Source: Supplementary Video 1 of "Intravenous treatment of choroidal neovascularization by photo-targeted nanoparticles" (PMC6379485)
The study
The authors make drug-carrying nanoparticles, about 19 nm across, whose cell-penetrating peptide is blocked by a light-removable group, and test them by intravenous injection in C57BL/6 mice with laser-induced choroidal neovascularization (abnormal vessel growth behind the retina).

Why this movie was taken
It follows nanoparticles in the living eye soon after injection. These are NP-AMF, particles without the peptide, labelled with a green fluorescein dye (AMF); green is the dye signal. One week earlier, four laser burns were made around the optic nerve head. The anaesthetised mouse, pupil dilated, was injected in the tail vein and the fundus (back of the eye) filmed with a Micron IV fundus camera. Single view, 1.5 to 3 min after injection; no running clock or scale bar is visible in the two frames seen. The printed label reads "1L 1min 30s" at the start ("1L" is not explained) and adds "half aperture" by the last frame, so a brightness change may come from the camera setting.

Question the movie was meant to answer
Where in the fundus is nanoparticle fluorescence seen in the first minutes after intravenous injection, and does it change over this time?

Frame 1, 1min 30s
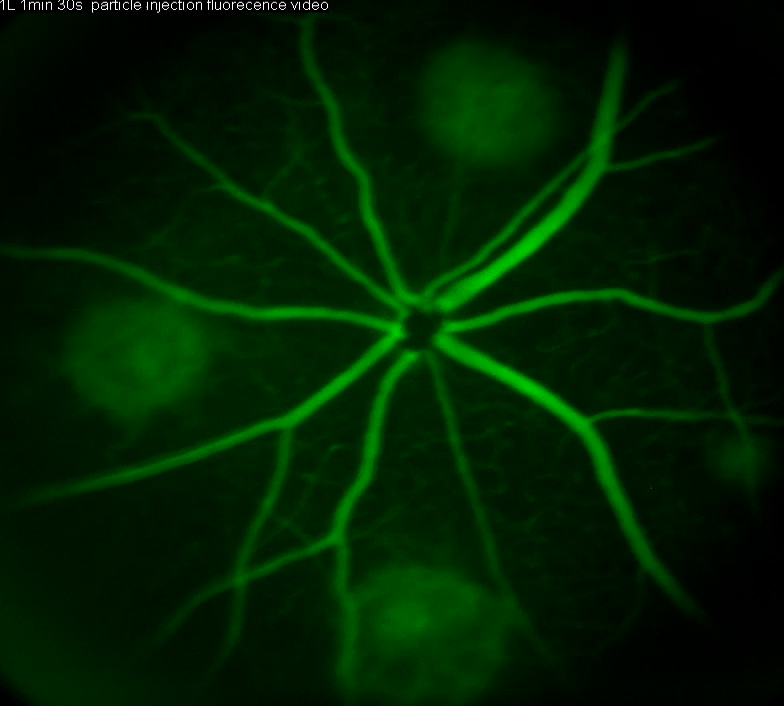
The mouse retina draws its inner blood supply from arteries that enter at the optic nerve head and veins that drain back to it. Tight junctions between the endothelial cells normally keep particles of about 19 nm inside these vessels. Behind the retina, the choroid's capillaries are fenestrated and leaky, but the pigment epithelium seals the retina from them, and in this black strain its melanin also hides much of their fluorescence. Laser burns break Bruch's membrane and the epithelium, and over the following week choroidal vessels typically sprout through the gap with immature, permeable walls. The movie asks whether circulating NP-AMF, which lacks the peptide, reaches these lesions, and whether its signal there changes.

By 1 min 30 s, NP-AMF has already spread through the retinal circulation: all the major vessels around the disc carry dye, as do fine branches between them. The wider, brighter trunks are probably veins. Vessel edges stay crisp, so no gross leakage is evident there. A smooth glow, about a quarter as bright as the trunks, also lies over the retina and the disc; it follows no vessel, so it is probably out-of-focus light rather than dye in the retina. Three broad, hazy patches and a smaller one beside a peripheral branch probably mark the four burns. Their signal could be particles inside new vessels, particles leaked into tissue, or choroidal dye showing through lost pigment; one frame cannot separate these.

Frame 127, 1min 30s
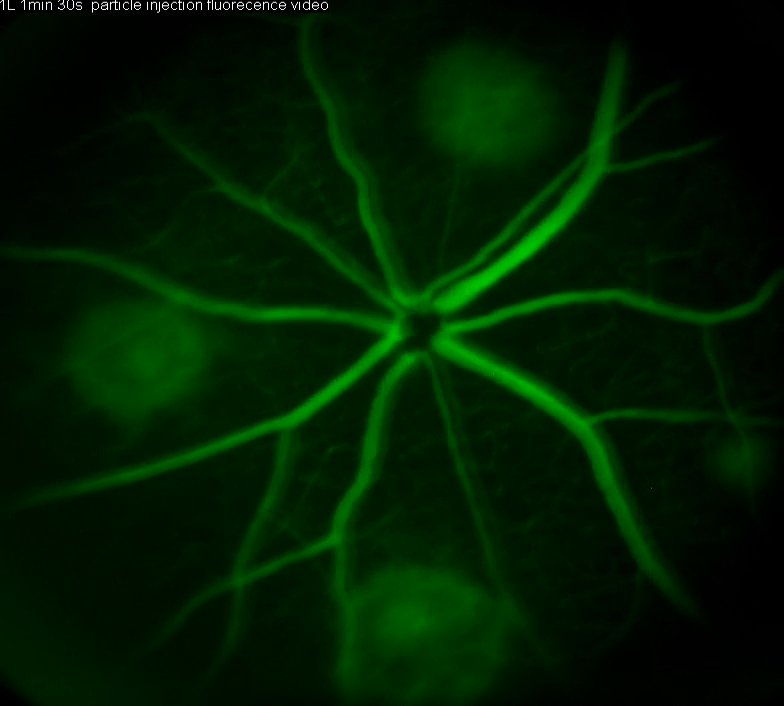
NP-AMF remains in circulation with no change in where it lies: the retinal arteries, veins and fine branches stay filled. The soft, doubled edges now seen on some vessels are motion smear, probably from a breath, not dye crossing the endothelium. They affect mainly vessels lying across the movement, while those running along it stay sharp. The diffuse glow over the retina and the disc fades by about 15% while the trunks lose only a few percent at most. Dye leaking into the retina would have raised it, so the inner blood-retinal barrier still appears to hold the particles. The glow could be fading fluorescence from the lens or cornea, or dye in the choroid, but its source is a guess.

The presumed burn sites keep their extent, including the brighter core of the lesion beside the downward-running vessel. Three of the four dim slightly, but nearly all of that is the shared glow: above their surroundings all four stay within about 3%. In fluorescein angiography, actively leaking new vessels typically produce a spreading, brightening haze. No such growth appears here, but if the 1,000 frames span the stated 90 s this interval is only about 11 s, too short to rule out slow leakage. The lesions' haziness beside well-defined retinal vessels fits a deeper, subretinal or choroidal source, though leaked dye could look similar.

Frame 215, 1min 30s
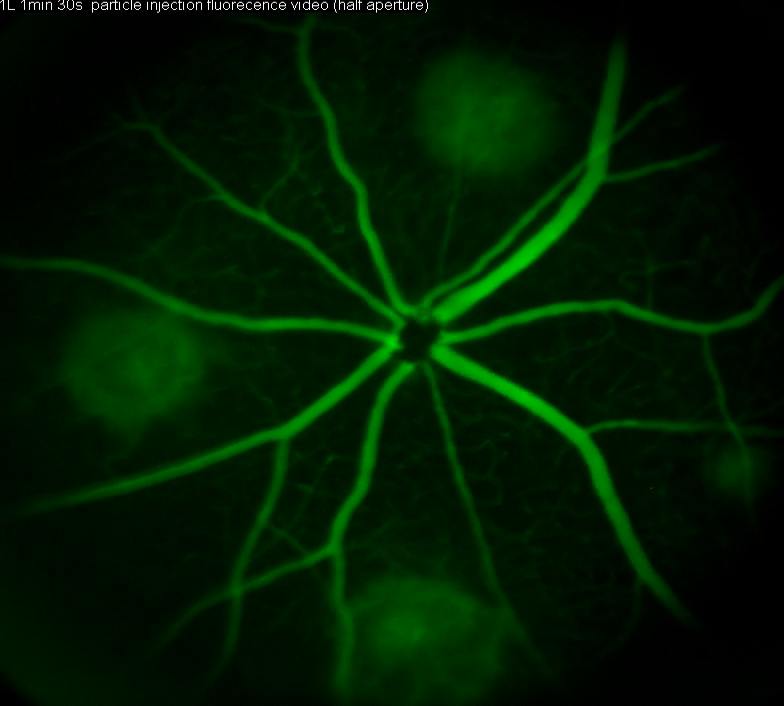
NP-AMF is still held inside the retinal vessels, and its distribution has not visibly changed. The trunks have returned to single, crisp edges and the fine branches between them are resolved again, which supports reading the earlier doubling as eye motion: dye that had crossed the endothelium would not clear back into the vessel this quickly. In general, particles near 19 nm are too large for ready filtration by the kidney, so sustained vessel filling is expected. Free fluorescein would also stay behind a healthy retinal barrier, however, so this pattern alone cannot prove the dye is still attached to its particle.

The presumed burn lesions keep their outlines and uneven interiors, with no haze spreading into neighbouring retina and no gain relative to the vessels. That argues against rapid leakage over this short interval, not against slow accumulation. The diffuse glow over retina and disc fades by another tenth or so, smoothly. The "half aperture" words are typed in during this interval without any step in brightness, so they probably describe the setting already in use and do not explain the fade.

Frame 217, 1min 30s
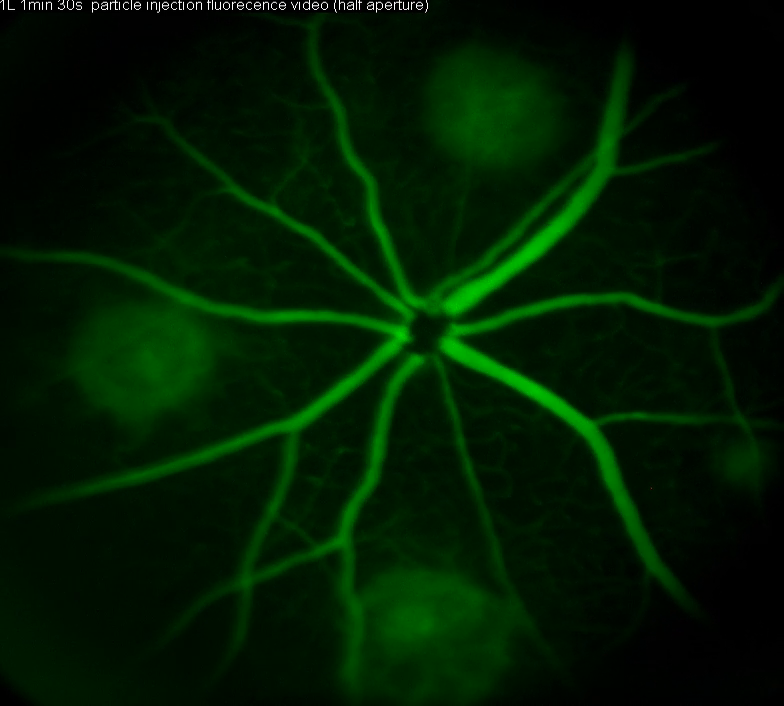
NP-AMF still fills the retinal circulation, with no visible change in where it lies. The trunks keep their relative brightness, and the fine branches near the disc stay faintly filled while the tissue around them and the disc centre remain dark. A mouse's blood recirculates within seconds, so by this time the dye has probably mixed through arteries and veins. The brighter trunks then most likely reflect thicker columns of dyed blood, not a filling wave still passing through. In rats given free fluorescein intravenously, retinal vessels, choroid and new-vessel lesions all peaked about 10 s after injection [PMC4449229], which agrees with first filling being long over.

The presumed burn lesions move together with the vessels as the eye shifts slightly, and they keep their extent, including the brighter core in the lower one. Their signal therefore belongs to fixed sites in the fundus, though this does not separate dye inside new vessels from dye already in tissue. No spreading haze appears, but these two views are only a fraction of a second apart if the 1,000 frames span the stated 90 s, so they cannot test leakage.

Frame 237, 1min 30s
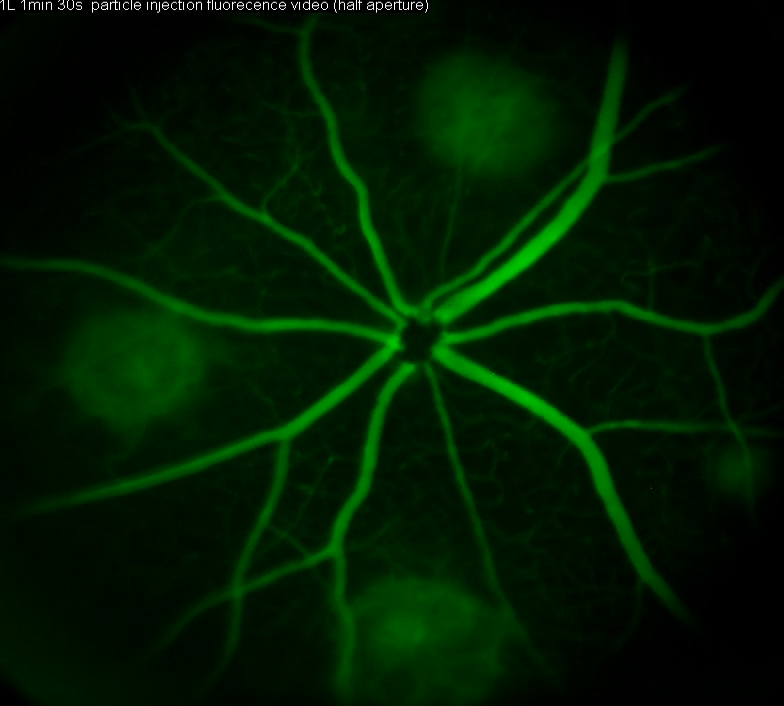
NP-AMF stays in the retinal vessels and at the presumed burn sites, with no lasting change in where it lies. The eye drifts slightly and briefly blurs, probably with breathing. When it steadies, the fine branches reappear as narrow lines against dark retina, so the inner barrier shows no sign of opening.

Individual structures brighten and dim in opposite directions as the eye moves: the trunk running up from the disc brightens as it sharpens, the upper lesion gains about 5%, and the lower lesion loses about 6%. Opposite changes of this size fit the eye shifting under uneven light and focus better than dye selectively entering or leaving. Beneath them the diffuse glow over the retina keeps slipping by a few percent. The lesions keep their borders and mottled interiors, with no haze advancing from them.

Because these particles lack the peptide, they should have little means of binding or entering cells. Signal in a lesion should then depend mostly on how much dyed blood it holds and on passive leakage. The steady pattern fits a blood-filled lesion, but earlier leakage that has since slowed would look the same.

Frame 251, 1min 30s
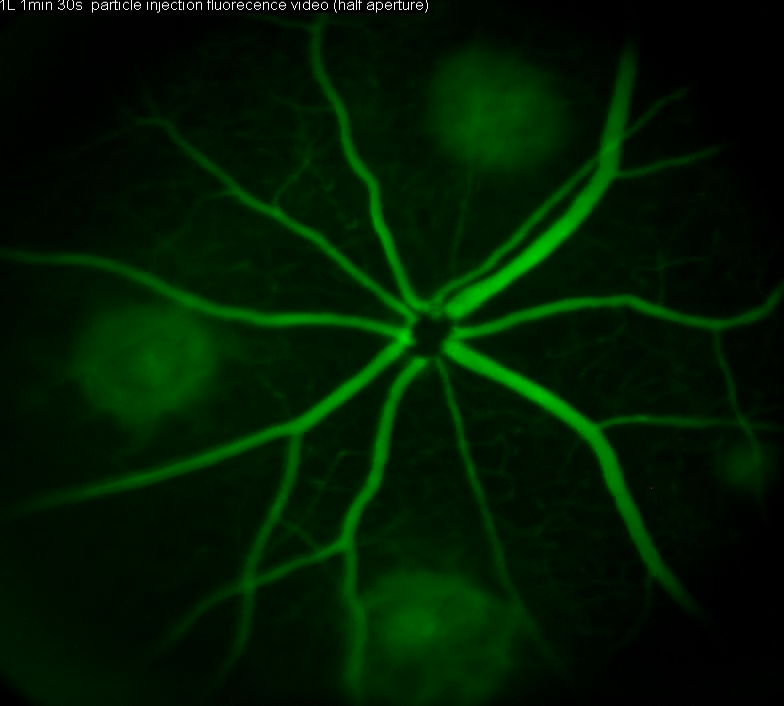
NP-AMF remains in the retinal vessels and at the presumed burn sites, with no lasting change in distribution. The whole fundus shifts and some vessels blur briefly, then their single edges and the fine branches return, again fitting eye motion, probably from breathing, rather than dye crossing the endothelium.

The lesions keep their borders, and the lower one keeps its bright core and darker bands. Freely spreading leaked dye would tend to smooth such structure, so the persistent mottling probably reflects uneven vessels, scar or remaining pigment, though dye trapped in tissue could also look patchy. The peripheral branch passing the smallest lesion stays traceable through the haze without an obvious break, consistent with a lesion source deeper than the retinal vessel.

Without a pre-injection view, some lesion signal could also be autofluorescence from damaged pigment epithelium or scar, a possibility my earlier notes omitted.

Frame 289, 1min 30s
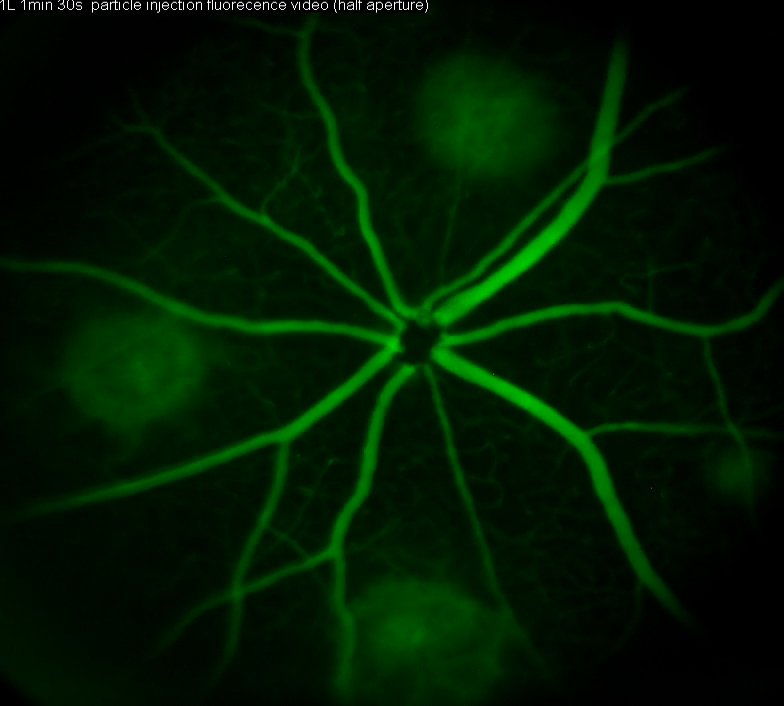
NP-AMF remains in the same retinal vessels and presumed burn sites, with no lasting redistribution. Some vessels blur while the eye moves, then narrow again, so the inner barrier still shows no sign of letting the particles out.

The fine branches between the trunks end up crisper than before, especially near the disc and toward the upper periphery. This is probably better focus on the inner retina rather than new filling, because many of the same branches were already faintly visible and the trunks narrow with them. The lesions do not sharpen along with these vessels, and the lower one's core looks slightly softer and dimmer. That difference modestly supports a lesion source deeper than the retinal vessels, as expected for choroidal new vessels, but diffuse dye in tissue would also stay hazy. The slight dimming is therefore not evidence that the lesions are clearing particles, and their borders show no advancing leak.

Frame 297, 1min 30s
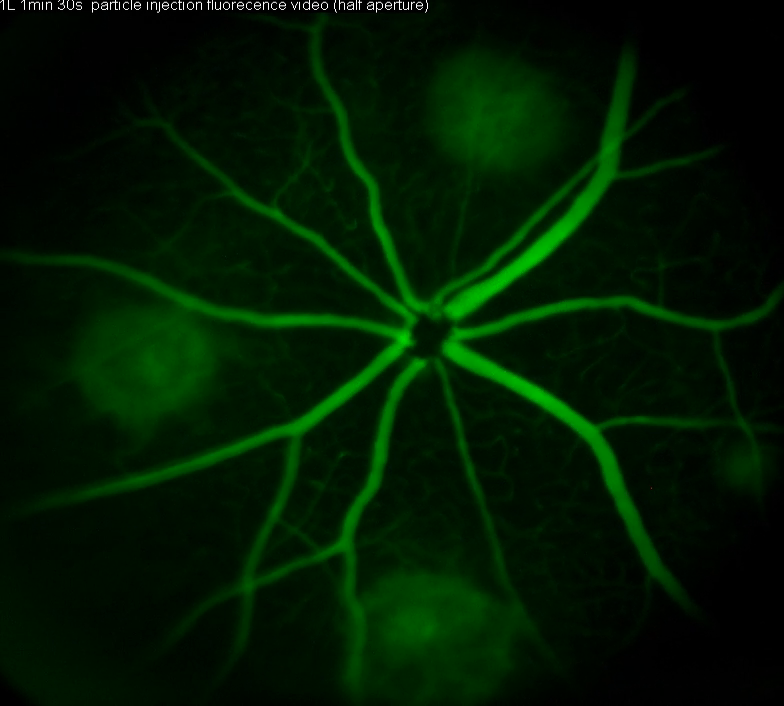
NP-AMF stays in the retinal vessels and presumed burn sites, with no lasting redistribution. The whole fundus shifts and the vessels lying across the movement widen and fade briefly, then return as single narrow lines. Dye that had crossed the endothelium would have left a halo, so the inner barrier again shows no sign of opening to the particles.

The lesions keep their borders. Their internal pattern is at least as clear as before: the lower one keeps its bright core and darker arcs, while the finest retinal branches look no crisper. The earlier dimming of that core has not progressed, which supports focus or illumination over clearance of particles. It also weakens my last depth argument, because lesion clarity varies with focus from moment to moment. The steady pattern still fits new vessels holding dyed blood, but dye already trapped in tissue, or autofluorescence, remains possible.

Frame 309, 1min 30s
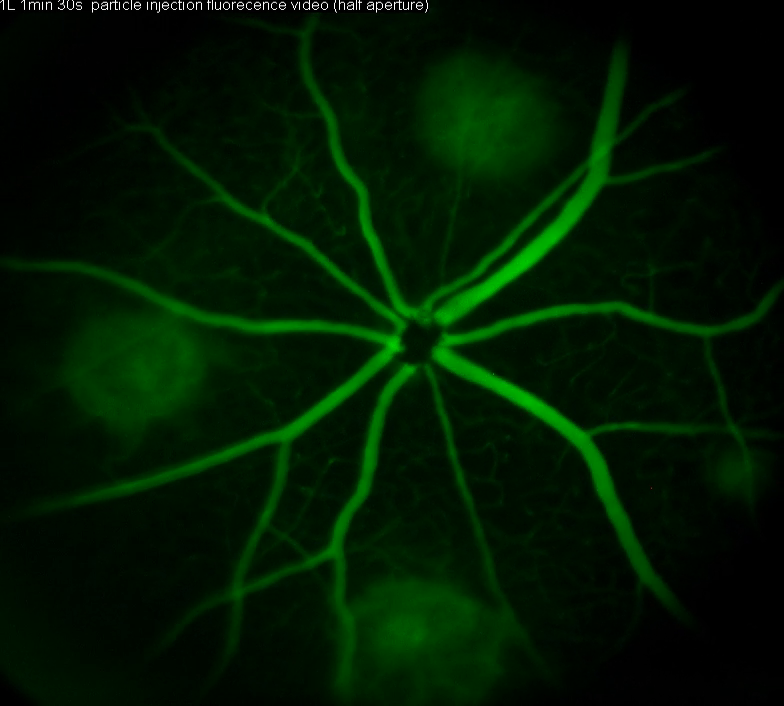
NP-AMF remains in the retinal vessels and presumed burn lesions, with no lasting redistribution. The eye shifts back and forth and the vessels lying across the movement soften briefly, then regain single edges beside dark retina, so the inner barrier still shows no sign of opening to the particles.

The lesions keep their borders. The cores of the lower and left lesions end slightly softer, but this is within their earlier focus-related fluctuation and does not show clearance.

The optic nerve head offers another check. In fluorescein angiography, the disc often stains late, as dye seeps in from the leaky choroid at its margin. Here the disc centre stays dark while the trunks around it stay bright, so no such seepage is visible. That could mean the particles are too large to cross readily, or simply that it is too early. The sustained vessel signal shows that dyed blood still circulates in the retina. It does not show flow through each lesion, because new choroidal vessels have a separate supply that this movie does not resolve, so lesion steadiness cannot separate circulating from trapped particles.

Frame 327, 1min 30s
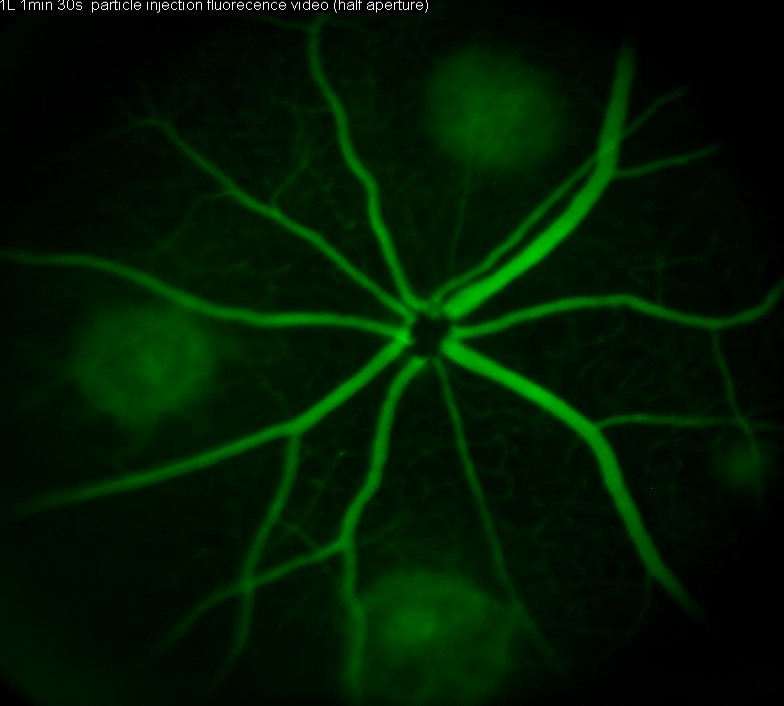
NP-AMF stays in the retinal vessels and presumed burn lesions, with no lasting redistribution. The eye shifts again, and the vessels lying across the movement briefly widen and fade before returning to single edges. The retina beside them and the disc centre remain dark, so there is still no visible escape of particles across the inner barrier.

The lesions keep their borders, and the cores of the left and lower ones remain visible. Their brightness does not rise relative to the trunks, as it should if particles were leaking in quickly and being retained. Slow leakage, or entry balanced by washout, could still go unnoticed.

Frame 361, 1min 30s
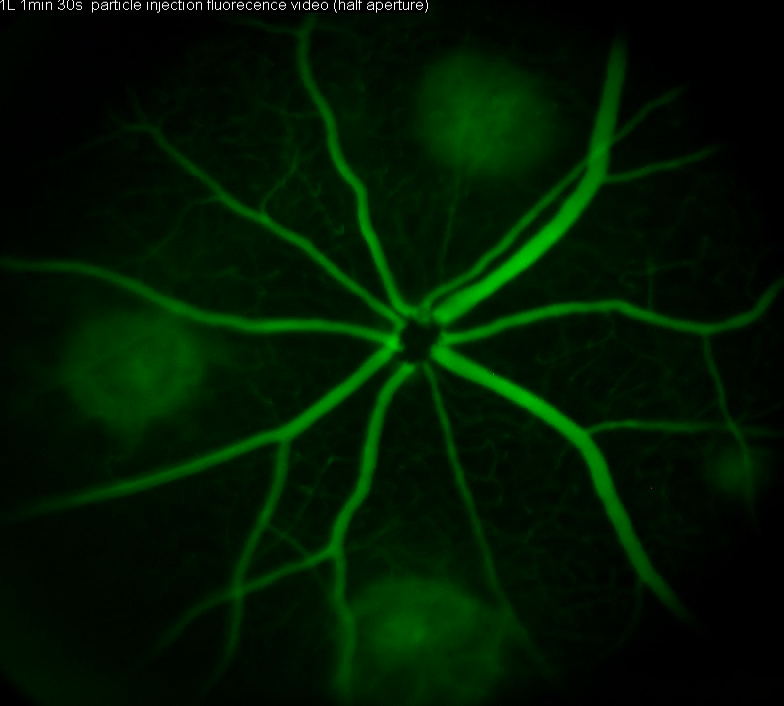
NP-AMF remains in the retinal vessels and the presumed burn lesions, with no lasting redistribution. The eye moves again, and the vessels running up from the disc and the thin one below it briefly widen and fade, then narrow to single edges with dark retina beside them. The inner blood-retinal barrier therefore still shows no visible escape of particles.

The lesions keep their borders. The left one ends with a faint core inside a darker, broken ring, and the lower one keeps its core and arcs, slightly dimmer. These contrasts have come and gone with focus before, so they do not show particles entering or leaving. A layered pattern could come from a vascular centre bordered by scar or surviving pigment, but that is a guess.

Retained particles should stand out more as the blood clears of dye. Neither vessel clearance nor relative lesion gain is evident here, so this interval cannot test retention.

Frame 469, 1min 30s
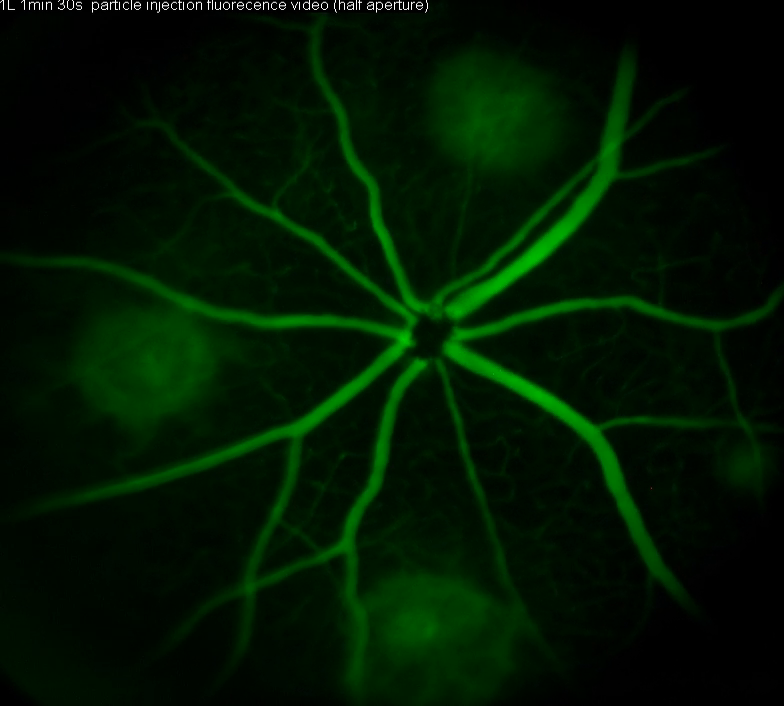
NP-AMF remains in the retinal vessels and presumed burn lesions, with no lasting redistribution. The eye keeps moving rhythmically, and the vessels running up from the disc and the thin one below it broaden and fade at least eight times, each time regaining narrow edges. The diffuse glow over the retina fades by about a tenth while the trunks lose only a few percent, so the tissue beside the vessels grows darker and the inner barrier still shows no visible escape of particles.

The lesions keep their borders, and the left and lower ones retain their cores. The lesion beside the peripheral branch stays about a third as wide as the upper and left ones and somewhat fainter, with no sign of catching up. Slower filling of that lesion would have narrowed the gap, so the difference more likely reflects the tissue, perhaps a weaker burn with fewer new vessels or more surviving pigment. Its place at the edge of the illuminated field could also make it look fainter, so its brightness is not a measure of particle uptake.

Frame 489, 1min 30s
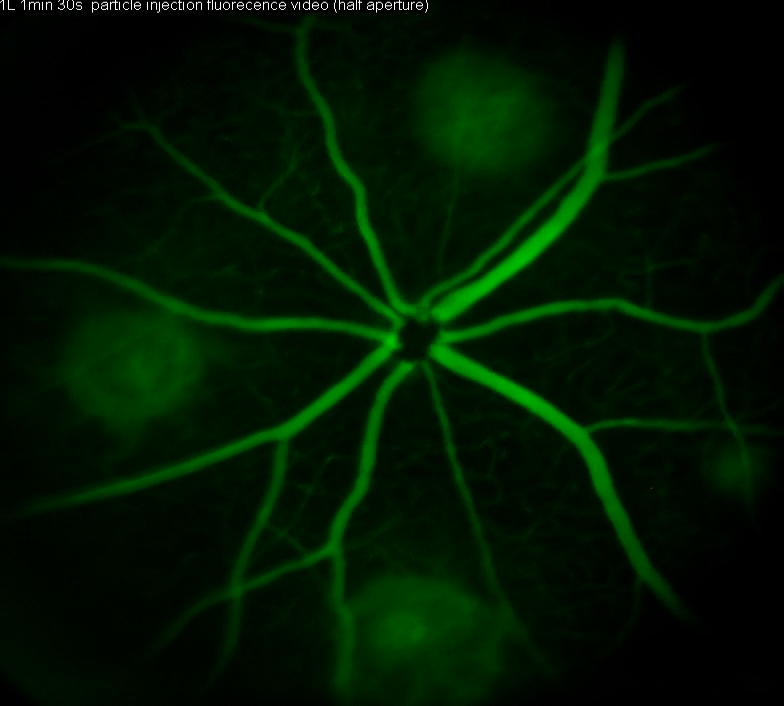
NP-AMF stays in the retinal vessels and presumed burn lesions, with no lasting redistribution. The vessels running up from the disc and the thin one below it broaden and fade twice as the eye moves. Each time they regain narrow edges beside dark retina, so the inner barrier still shows no visible escape of particles.

The lesions keep their borders. The left and lower cores end slightly softer, within their earlier fluctuation, so this does not show clearance.

The steady filling also bears on whether the particles stay dispersed in blood. Large aggregates could lodge in narrow vessels, leaving bright plugs or unfilled segments beyond them. No major trunk or traceable branch develops either, and the narrow vessel paired with the broad upper trunk remains continuously filled. The particles therefore probably circulate without gross clumping, although small aggregates or blocked capillaries would be below what this view can resolve.

